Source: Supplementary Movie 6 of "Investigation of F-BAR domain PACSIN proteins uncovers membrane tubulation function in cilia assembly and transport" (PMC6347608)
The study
The authors examine what the membrane-shaping proteins PACSIN and EHD do when cells build a primary cilium by the intracellular pathway, in which the cilium begins to develop inside the cytoplasm. They use cultured human cells and zebrafish embryos.

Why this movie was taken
It follows EHD1-labelled membrane near the centrioles early in ciliogenesis. A live human RPE-1 cell stably expressing three markers was serum starved for 3 h to start ciliogenesis. Panels, left to right: SNAP-Centrin1 (centrioles, far-red SNAP dye), Smo-RFP (SMO, a ciliary membrane marker), GFP-EHD1 (a membrane trafficking protein), Merge (GFP-EHD1 green, Smo-RFP red, centrioles blue), and a drawing by the authors with centrioles in blue and, where present, GFP-EHD1 membrane outlined in green. Spinning disc confocal, single xy plane, smoothed; one frame per minute, clock 00:00 to 00:06 (read as h:min). No knockdown or drug is stated. No scale bar is visible in the frames seen.

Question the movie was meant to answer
How does GFP-EHD1-labelled membrane near the centrioles change over time, and where does it lie relative to the centrioles and the SMO signal?

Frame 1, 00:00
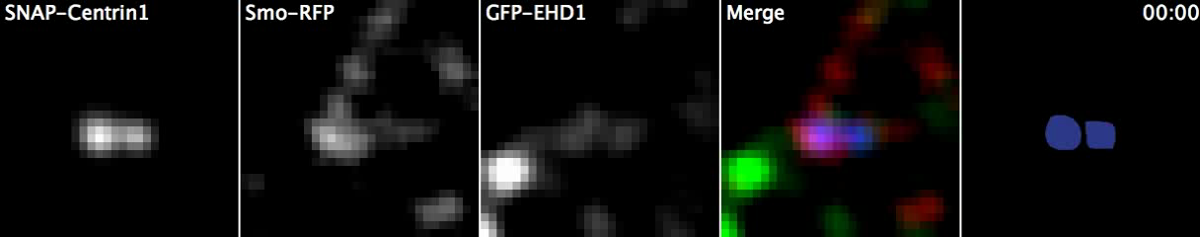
Serum withdrawal has pushed this RPE-1 cell toward building a primary cilium, the antenna that receives Hedgehog signals through SMO. In the intracellular pathway, known from other work, small vesicles dock on the distal appendages of the mother centriole and fuse into a ciliary vesicle, which later becomes a double sheath around the growing axoneme. EHD1 is a membrane-remodelling ATPase that assembles on curved membranes and is needed for docked vesicles to become a ciliary vesicle; its partner PACSIN bends membrane through its F-BAR domain. Both also help form membrane channels from this early compartment to the plasma membrane, which can exist even before the axoneme grows (PMC13408954). The movie asks how EHD1 membrane at this site is shaped over minutes, and how it relates to SMO.

At the start, the two centrioles lie side by side, and SMO is concentrated over one of them. That one is probably the mother, already carrying ciliary-type membrane, although a single plane cannot prove docking. More SMO puncta form a chain leading away from it, possibly vesicles or a tubule. EHD1 is strongest on a separate compartment beside the pair, perhaps an endosome, which has little SMO. Only weak EHD1 signal extends to the centrioles, and the authors outline no EHD1 membrane there, so any EHD1 structure is still faint or not yet organised.

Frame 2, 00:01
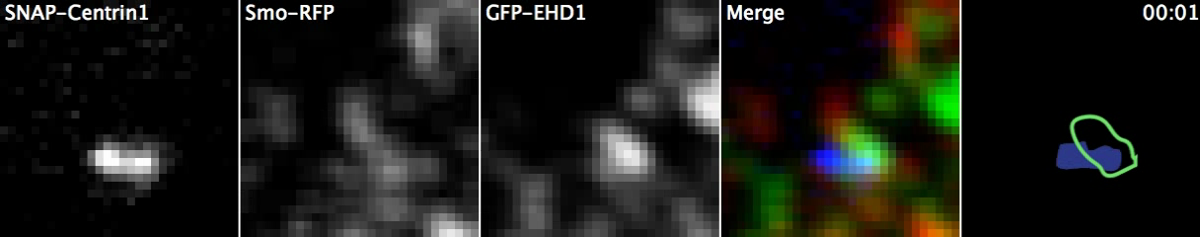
EHD1-positive membrane is now concentrated at the centrioles. Within a minute, the faint EHD1 signal there has given way to a compact, elongated patch over one centriole that extends beyond the pair, and the authors outline it for the first time. The wider field is brighter too in both EHD1 and SMO, so a shift of plane or display may contribute, but the roughly fourfold local rise exceeds that general change. EHD1 may have assembled on membrane already docked there, or an EHD1-coated carrier may have arrived. The bright compartment beside the pair is gone from its earlier place, but one frame per minute in a single plane cannot show whether it moved in, dispersed or left focus.

SMO now forms a weaker, elongated streak that runs along the EHD1 patch and only partly overlaps it, so the two proteins probably share some membrane without matching fully. The EHD1 patch favours the centriole opposite the one SMO marked before. Unless the pair turned between frames, this weakens my earlier choice of mother, which should stay open. Fainter EHD1 puncta on the patch's far side could be vesicles or a tubule, but no continuous connection is resolved.

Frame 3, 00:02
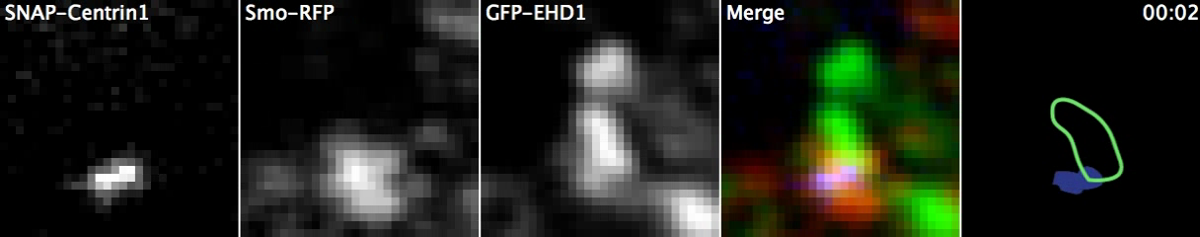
The EHD1 membrane at the centrioles is lengthening into a tubule-like projection. The compact patch of a minute ago is now a longer, narrow structure with its base at the same centriole and its far end pointing into the cytoplasm, and the authors' outline stretches with it. EHD1 and PACSIN can bend and tubulate membrane in other systems, so they may be drawing out membrane already here. Fusion of another EHD1 carrier, or a tilt that brings more of a tubule into the plane, would look similar.

A second bright EHD1 body lies just past the tip, outside the outline. Faint signal between them could mean a thin neck, or only blur between two close compartments, so budding and arrival both remain possible.

SMO has gathered over the centriole pair and the projection's base, while the outer part carries much less. EHD1 membrane therefore reaches beyond the SMO-rich zone. SMO's spread across both centrioles still leaves the mother unidentified.

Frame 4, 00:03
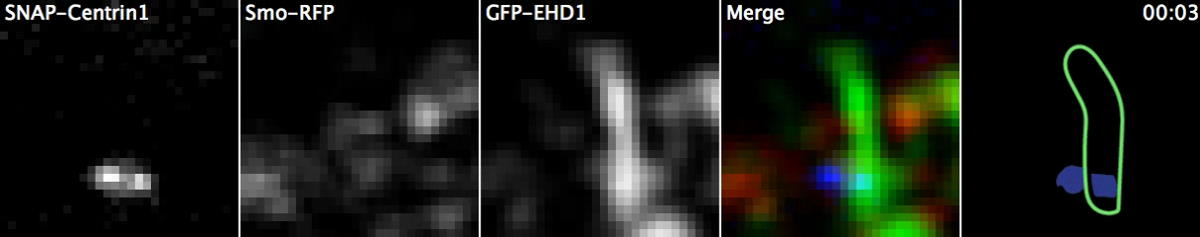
The EHD1 membrane now forms one continuous tubule, about 1.7 times as long as the structure outlined a minute ago and still narrow. It runs from the same centriole, which it slightly overshoots, out to roughly where the separate EHD1 body sat, and the gap between them is filled. This argues against that body having budded off. It probably fused with the tubule, or was already its outer part, joined by a neck outside the focal plane. The projection and body together already spanned most of this length, so pure extension from the base is less likely.

EHD1 has stayed with this centriole for three frames, so it is probably the mother. A bright EHD1 compartment that was already nearby at 00:02 now abuts the tubule's base, but continuity is unresolved.

SMO has largely faded from the centrioles. It is weak along the whole tubule and not enriched at the base, while a brighter SMO punctum lies off to its side, near other EHD1 membrane. SMO membrane may have moved away or left focus; either way, EHD1 tubule shape and SMO content are not tightly coupled here.

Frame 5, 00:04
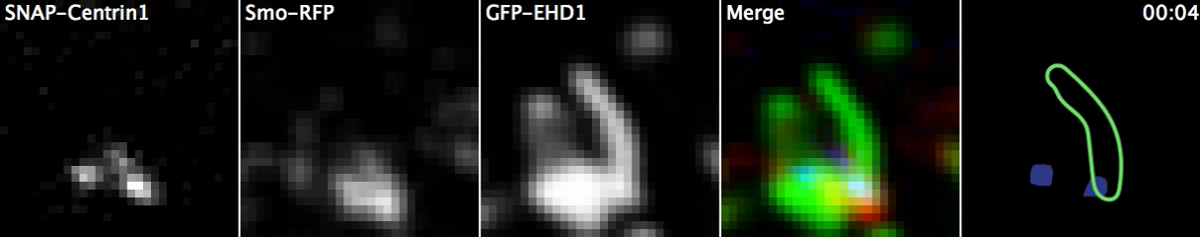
The EHD1 tubule has persisted but stopped lengthening: it is similar in length or slightly shorter, and now bends along its outer half. A narrow membrane tube that changes shape while staying anchored at the same centriole is probably flexible and pushed or pulled by its surroundings, though tilt out of the plane could mimic shortening. The continued attachment strengthens the case that this is the mother.

A large, bright EHD1 compartment now lies against the tubule's base, between and just beside the centrioles, with a shorter EHD1 arm rising from its other side. It may be the compartment that abutted the base a minute ago, perhaps endosomal membrane supplying the site, but its brightness hides whether it is continuous with the tubule, and the authors exclude it.

SMO is again strong at the base, so its earlier fading was not a lasting loss. It is strongest just beside the anchoring centriole and spreads onto the near side of the large compartment, so one plane cannot assign it to the tubule alone. The tubule's outer part carries almost none. The two centrioles outlined by the authors lie nearly twice as far apart as a minute ago, through real separation or rotation of the pair. A fainter third centrin spot beside the tubule's base, which the authors leave out, could be a centrin-containing satellite or a smear of a moving centriole, and makes the pairing less certain.

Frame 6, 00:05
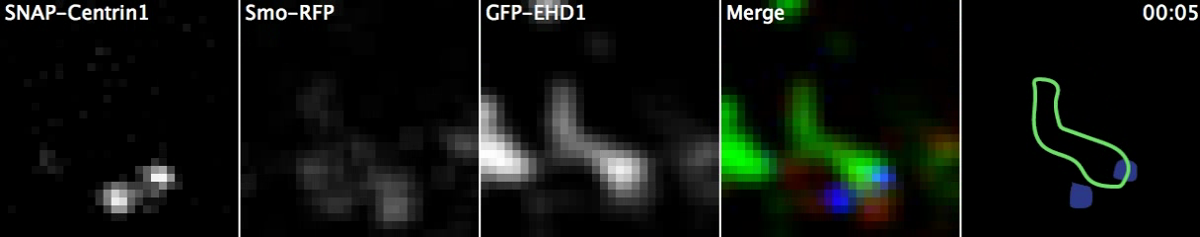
The EHD1 tubule stays anchored at the centriole while its shape changes sharply. It is about as long as before, but it now lies as two arms meeting at a pronounced bend, with the outer arm shifted over toward the other centriole's side. The centrioles are almost as far apart as a minute ago, but the line joining them has turned by about 40 degrees, and the tubule's base segment has turned the same way by about 50 degrees. The base was therefore probably carried round with the centriole that anchors it. The outer arm turned slightly the opposite way, so something else, perhaps a motor or a neighbouring organelle, must have held or pulled it. A one-minute gap cannot exclude remodelling or a different pairing of the centrin spots.

What is probably the same large EHD1 compartment, with its shorter arm, now lies well apart from the tubule across a dark gap. It was therefore probably a neighbour or a transient contact, which weakens my suggestion that it supplies this site. It carries almost no SMO, so the SMO it overlapped at 00:04 probably belonged to membrane nearer the centriole. The tubule's base remains bright, so some EHD1 membrane could have been left behind, but no scission is resolved.

SMO around the pair has dimmed again and lies mostly beside it, on the side away from the tubule. The tubule has little SMO anywhere, at its base or its outer arm, reinforcing the loose relationship between the two proteins.

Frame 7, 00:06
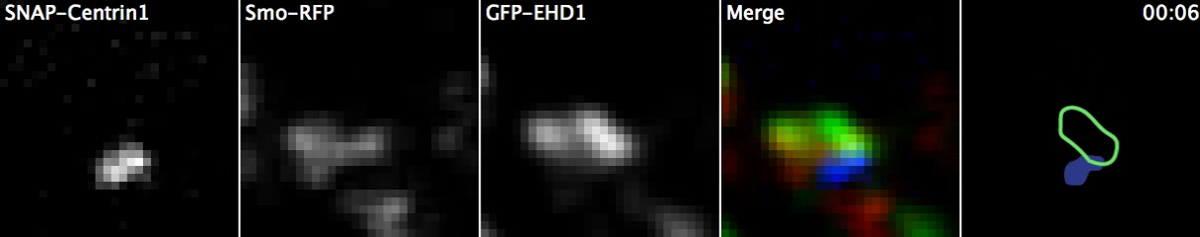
The EHD1 tubule has withdrawn from view to a short stub within a minute. The outlined membrane is less than half its former length, close to the compact patch first outlined at 00:01, and about as wide as the tubule's base was at 00:05. The base therefore persists while the outer arm is lost from the plane, so the tubule looks like a dynamic extension of lasting centriolar membrane. The arm may have retracted, been cut off or tilted away; EHD1 can cut membrane tubes in reconstituted systems (PMC9741607), but no scission is resolved here. The stub still meets the same end of the centriole pair. The two centrioles now lie less than half as far apart as a minute ago, so the pair has tilted or drawn together, and tilt could also hide part of a tubule.

A second EHD1 body lies beside the stub, joined by dimmer signal, and the authors exclude it. It sits near where the tubule's bend was relative to the centrioles, so it could be what remains of the outer part. However, it is rich in SMO, unlike both that outer part and the neighbouring compartment at 00:05, so a newly arrived SMO carrier, or SMO membrane joining the old tubule, is equally possible. SMO also overlaps the stub's centriole-facing half, while its outer end carries little. SMO and EHD1 membranes thus meet repeatedly near the centrioles, but delivery of SMO or cilium formation is not shown here.

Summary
Known from other work: in the intracellular pathway, vesicles dock on the mother centriole and fuse into a ciliary vesicle, with EHD1 and its partner PACSIN remodelling the membrane. In this serum-starved RPE-1 cell, EHD1 was only faint at the centrioles at 00:00, while SMO was already concentrated over one of them. By 00:01 EHD1 membrane formed a compact patch over the other centriole, probably the mother. The patch lengthened into a projection by 00:02, with a separate EHD1 body just past its tip. At 00:03 a continuous narrow tubule, about 1.7 times as long, spanned that gap, probably because the body fused with it or was already its outer part. The tubule bent at 00:04. At 00:05 it bent more sharply, as its base turned in the same direction as the centriole pair, and by 00:06 only a short stub, as wide as the former base, remained in the outline. SMO membrane came and went around the base. Early centriolar membrane here therefore seems to be an anchored, flexible compartment whose tubule appears and withdraws within minutes.

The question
The movie answers this partly. It shows EHD1 membrane changing from faint signal (00:00) to patch (00:01), projection (00:02), tubule (00:03 to 00:05) and stub (00:06); some of the first rise may be a change of plane or display. From 00:01 its base meets the centriole pair, apparently at one centriole, while the far end reaches into the cytoplasm. SMO overlaps the base best at 00:02 and 00:04, is weak along the whole tubule at 00:03, lies mostly beside it at 00:05, and overlaps the stub's centriole-facing half at 00:06. One plane, one-minute gaps and one cell leave unresolved whether the tubule grew, fused, retracted, was cut or tilted, which centriole is the mother, and whether the tubule touches the plasma membrane. Without perturbation, EHD1's role is untested.

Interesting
First, the tubule may lengthen by joining a second EHD1 compartment: the body beyond the tip at 00:02 is gone as a separate object when the tubule fills its place at 00:03. Confidence is moderate to low. Fast volumetric imaging with photoactivated EHD1 in one compartment would test for mixing.

Second, the outer tubule carries EHD1 but little SMO (00:02 to 00:05). Only at 00:02 and 00:04 is SMO clearly richer at the base; at 00:03 and 00:05 it is low throughout. SMO may be held near the centriole at times, or the tubule may be a separate trafficking membrane. The SMO-rich EHD1 body beside the stub at 00:06 may mark a carrier or an exchange of membrane. I am fairly sure of the pattern in this plane, but not of its cause. A general membrane dye, other ciliary cargoes and correlative electron microscopy would help.

Third, the tubule bends and then shortens within minutes. Its base turning with the centrioles suggests firm anchoring, while the outer part moves on its own. In the same study's RPE-1 cells after 24 h starvation, EHD1 tubules at the base of a cilium extend, branch and retract, and one appears to separate (Supplementary Movie 1), so both retraction and cutting are plausible. EHD1 and PACSIN1 also help form channels to the cell surface (PMC13408954), so this tubule may be seeking such a connection. Confidence in the shape change is high, in the mechanism low. Three-dimensional imaging with microtubule or actin labels, acute motor inhibition and an extracellular dye would separate force, tilt and surface connection.

